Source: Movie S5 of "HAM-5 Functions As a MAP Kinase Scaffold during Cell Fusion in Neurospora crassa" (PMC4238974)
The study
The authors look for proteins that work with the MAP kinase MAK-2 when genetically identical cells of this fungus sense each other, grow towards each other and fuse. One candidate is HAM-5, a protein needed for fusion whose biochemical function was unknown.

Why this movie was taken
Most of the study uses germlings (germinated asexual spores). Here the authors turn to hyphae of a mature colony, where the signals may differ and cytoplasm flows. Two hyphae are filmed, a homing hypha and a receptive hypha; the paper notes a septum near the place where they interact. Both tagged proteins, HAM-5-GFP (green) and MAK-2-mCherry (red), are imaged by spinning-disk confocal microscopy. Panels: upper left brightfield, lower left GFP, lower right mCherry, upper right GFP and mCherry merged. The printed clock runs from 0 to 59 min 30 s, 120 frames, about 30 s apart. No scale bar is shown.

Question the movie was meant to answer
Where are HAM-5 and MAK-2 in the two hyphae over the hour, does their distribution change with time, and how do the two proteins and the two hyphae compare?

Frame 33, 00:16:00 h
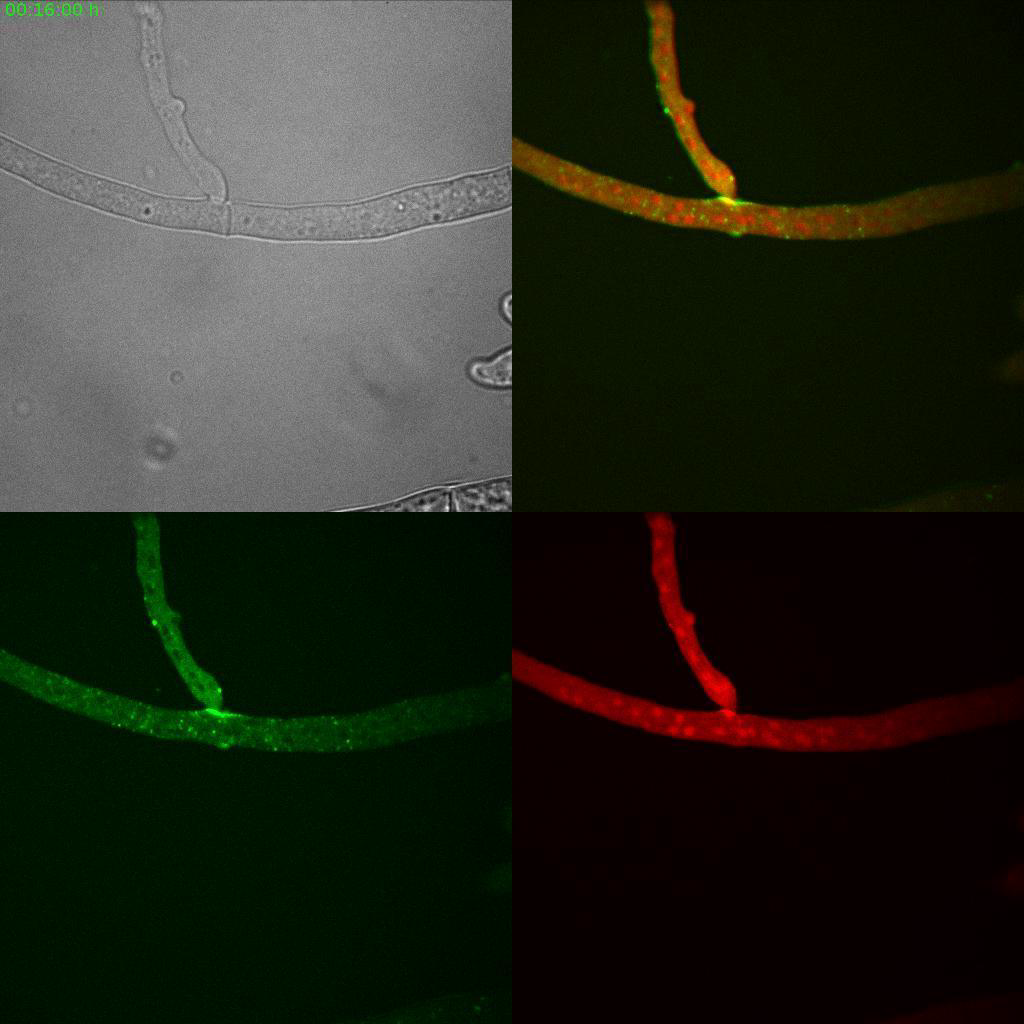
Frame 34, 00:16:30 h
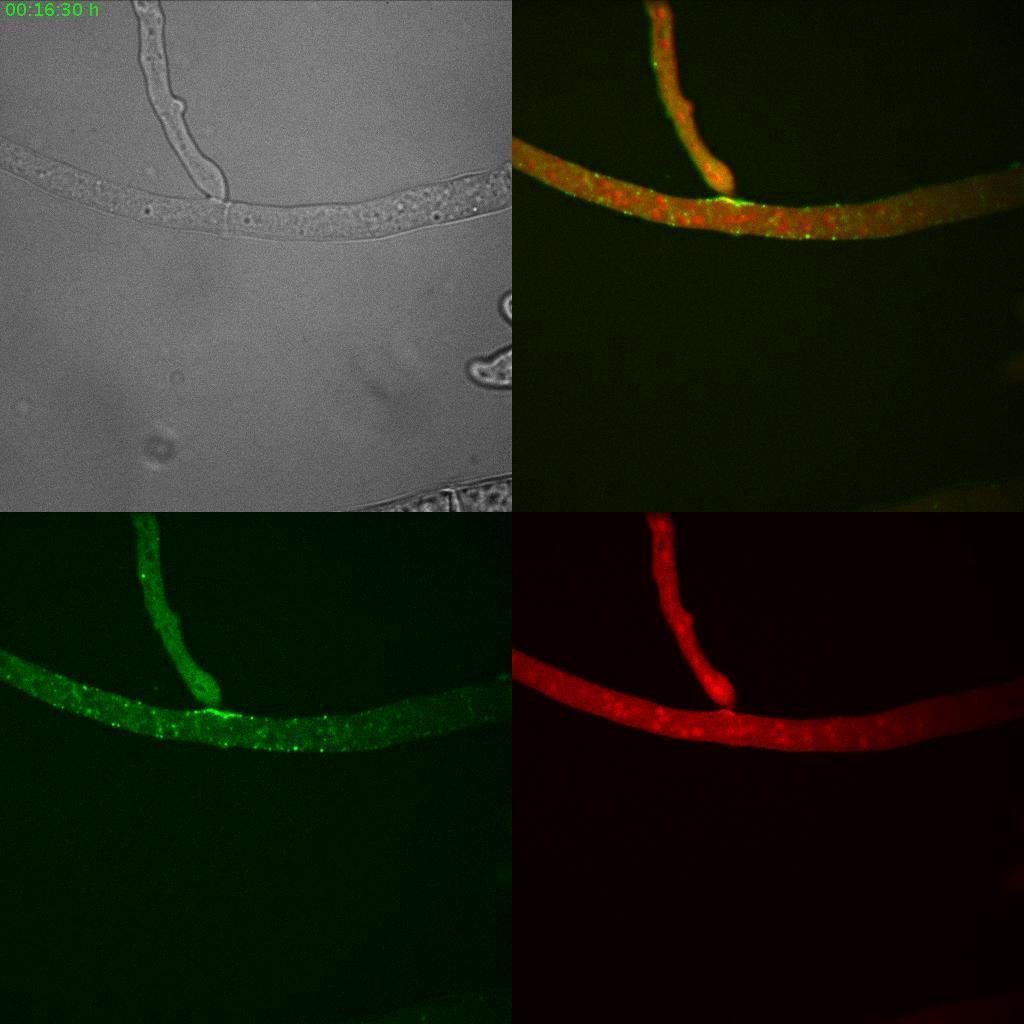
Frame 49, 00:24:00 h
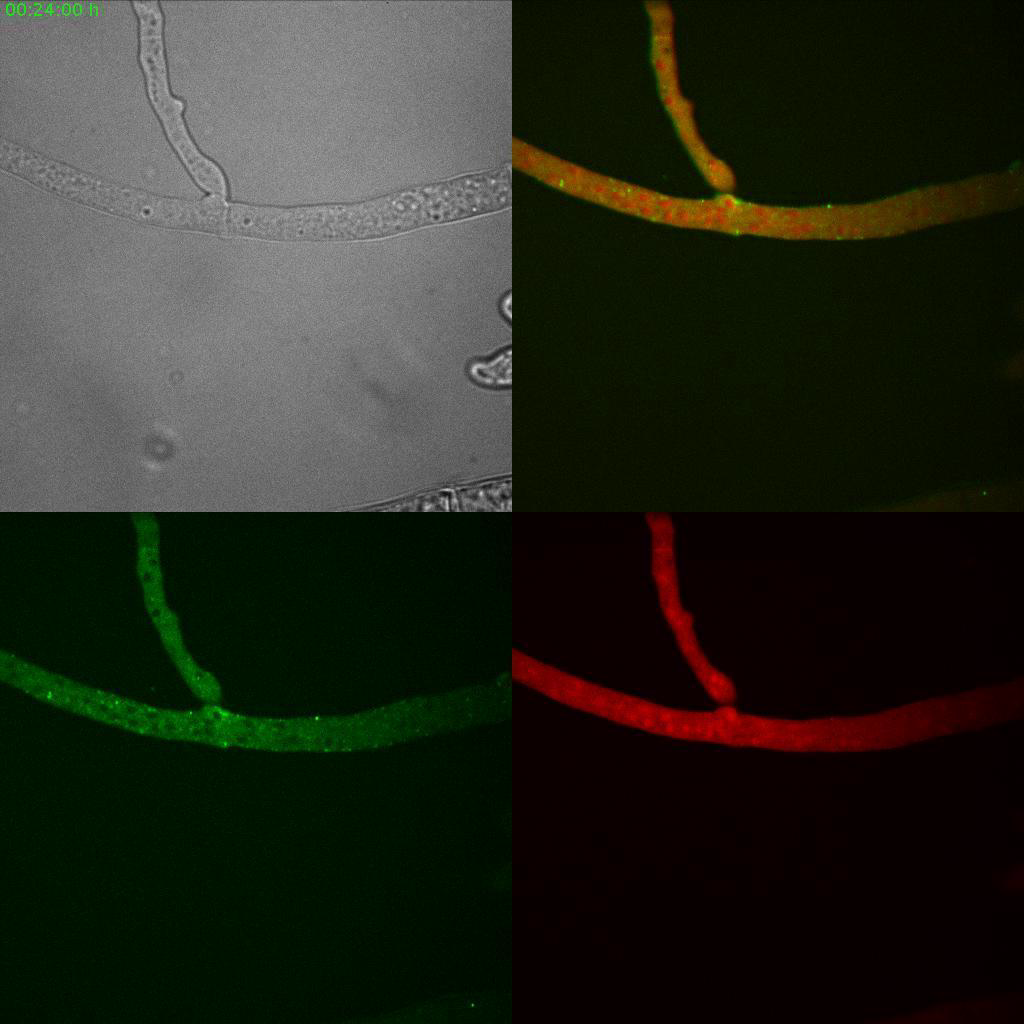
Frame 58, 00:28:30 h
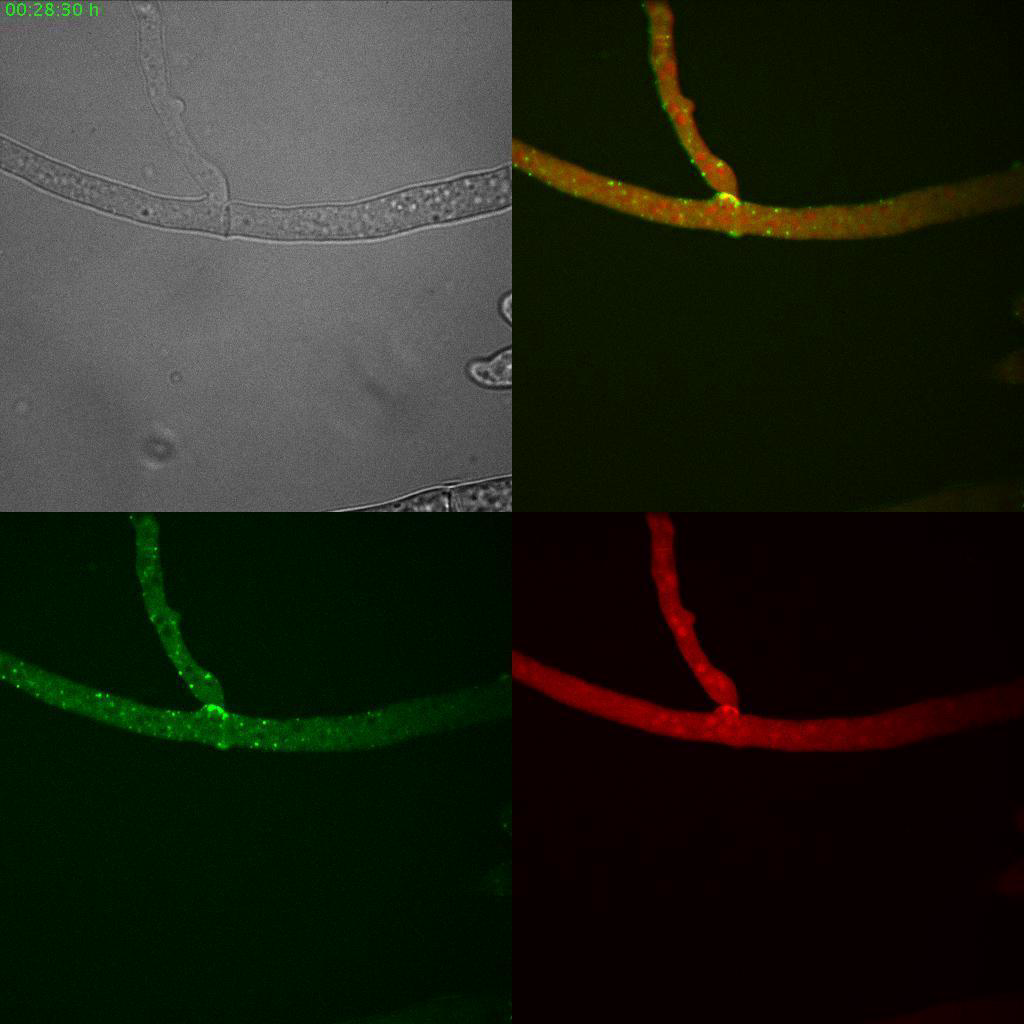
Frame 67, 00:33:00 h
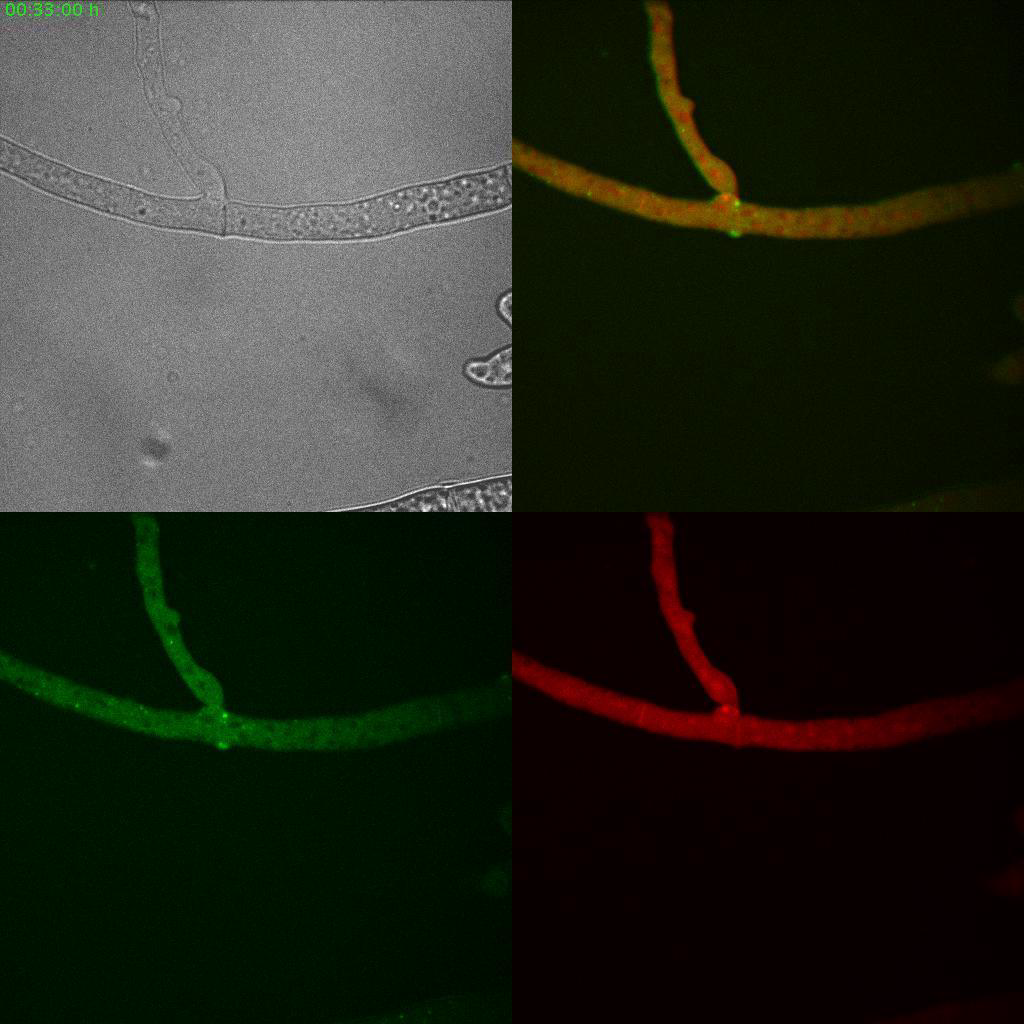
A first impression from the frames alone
The two hyphae switch from alternating to shared HAM-5 cycles without visible fusion. Seen: HAM-5 puncta fill the homing hypha near 0, 7:30, 14 and 20 min and the receptive hypha near 3:30, 10:30, 17 and 23 min. From about 28:30 both fill and clear together near 29:30, 37:30, 45:30 and 53-54 min. The receptive hypha keeps roughly its own pace, while the homing hypha has one long interval (about 20 to 29:30, with only a weak rise near 25). Inference: the homing hypha delays by about half a cycle and locks to the receptive rhythm. A dark boundary persists at the contact, so tight membrane apposition, a concentrated signal in the cleft or a tiny opening could change the sign of the coupling. This would be a phase transition between coupled oscillators before evident cytoplasmic merging.

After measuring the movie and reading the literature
Two hyphae share one rhythm after fusing
In one pair of fungal filaments, a signalling protein first gathers into bright spots in each filament by turns and then in both at once, a change that the original paper already reports and puts down to the two filaments fusing.

What could not be shown comes first. Whether cytoplasm passes between these two hyphae is untested by me: both carry the same labels in similar ratio, no organelle was followed through, and brightfield contrast at the contact, compared at matched focus, does not fall at the time of the switch. The date of fusion used here is the authors'.

When two Neurospora hyphae court, each gathers the scaffold HAM-5 into puncta and at the contact in turn. The first reader saw the turn-taking become a shared rhythm and proposed that the coupling changes sign before the cells merge.

The switch is real in this one pair. Over 120 frames, the homing hypha and the two receptive compartments are opposite before 22 min (r = -0.94, -0.89) and together from 27 min (+0.91, +0.93). Three of three homing peaks fall between receptive peaks before; four of four coincide within half a minute after. The phase is flat, steps between about 21 and 26 min, and is flat again, so this is not drift. The receptive compartments agree throughout, which argues against focus or bleaching. Two details were wrong: the receptive hypha slows as well, from about 6.5 to 8 min, and the homing hypha does not trail afterwards.

The claim that this happens before merging is not supported. The receptive side domes into the homing tip from about 22:30, the HAM-5 plate at the contact breaks up by 24 min and then blinks once per shared cycle, and later troughs show no visible boundary in diffuse GFP. These fit fusion but do not prove it: the diffuse signal bridges the contact in 21 of 22 frames even at 11-22 min. In S3, where labels differ, transfer at fusion is plain. An open wall with closed membranes remains possible.

Other movies help only in part. The S2 pair is antiphase (-0.90) and the fused S6 network is in phase across the junction (0.79, 0.85, 0.44) over little more than one cycle. None of four shows a clean switch; S3 after fusion gives only 0.21.

The paper reports the result itself. Its text puts membrane merger at 22 min with completely coordinated oscillation for 30 min more, the Movie S5 caption says alternating before and simultaneous after, and Figure 7C plots both hyphae with the fusion line. A 2026 study describes the same transition for EOP-1 in germlings. What is left is a longer cycle and a homing delay in one pair, cause unknown. The finding is ordinary for this field and already in print.

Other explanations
1. Coupling changes sign while membranes are still closed (first reader): not excluded by my measurements. The dome could be an opened wall with membranes intact. Opposed by the authors' date of merger and reported flow. About 8%.
2. Drift from unequal periods: rejected; flat, a step in about 5 min, flat again.
3. Focus or bleaching artefact: rejected; a shared artefact cannot give r = -0.94, and the two receptive halves agree throughout. Under 1%.
4. A rhythm imposed on all cells or chance: about 3%. S6's unconnected cluster mostly does not follow the network (-0.50, -0.17, 0.38, -0.15, -0.40), but S1's unpaired cell partly does, and these records are short.

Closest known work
PMC4238974 (source, opened): nearest; the same movie and the same switch, attributed to fusion. Left over: a phase measurement, and the cycle length before and after, in one pair.
PMC13075794 (passages opened; N. crassa germlings, GFP-EOP-1, 2026): says cells go from antiphase before fusion to synchronous behaviour after merger (figure panel n = 9). Different protein, germlings instead of hyphae; same transition.
PMC10522335 (passages opened; Arthrobotrys flagrans, 2023): single-cell oscillations slow and enter antiphase as hyphae approach. That is the step before contact, not after fusion.
PMC4239118 (search listing only): companion paper on HAM-5; not opened.

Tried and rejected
GFP/mCherry ratio as a mixing test: uninformative, labels already alike. Dip across the contact: finds the early gap (median 0.30 GFP, 0.19 mCherry before 5 min) but reaches flank level at about 11 min, before any phase change. Brightfield contact contrast: dominated by focus, and no drop at matched focus, which goes against my eye. Kymographs for organelles crossing: no clear track at 30 s spacing, and never shown able to find one. S3 as a second switch: first regions were empty; rerun gives fusion but only r = 0.21 afterwards. S1: too noisy. Red puncta counts pick up nuclei, so MAK-2 phase was not scored.

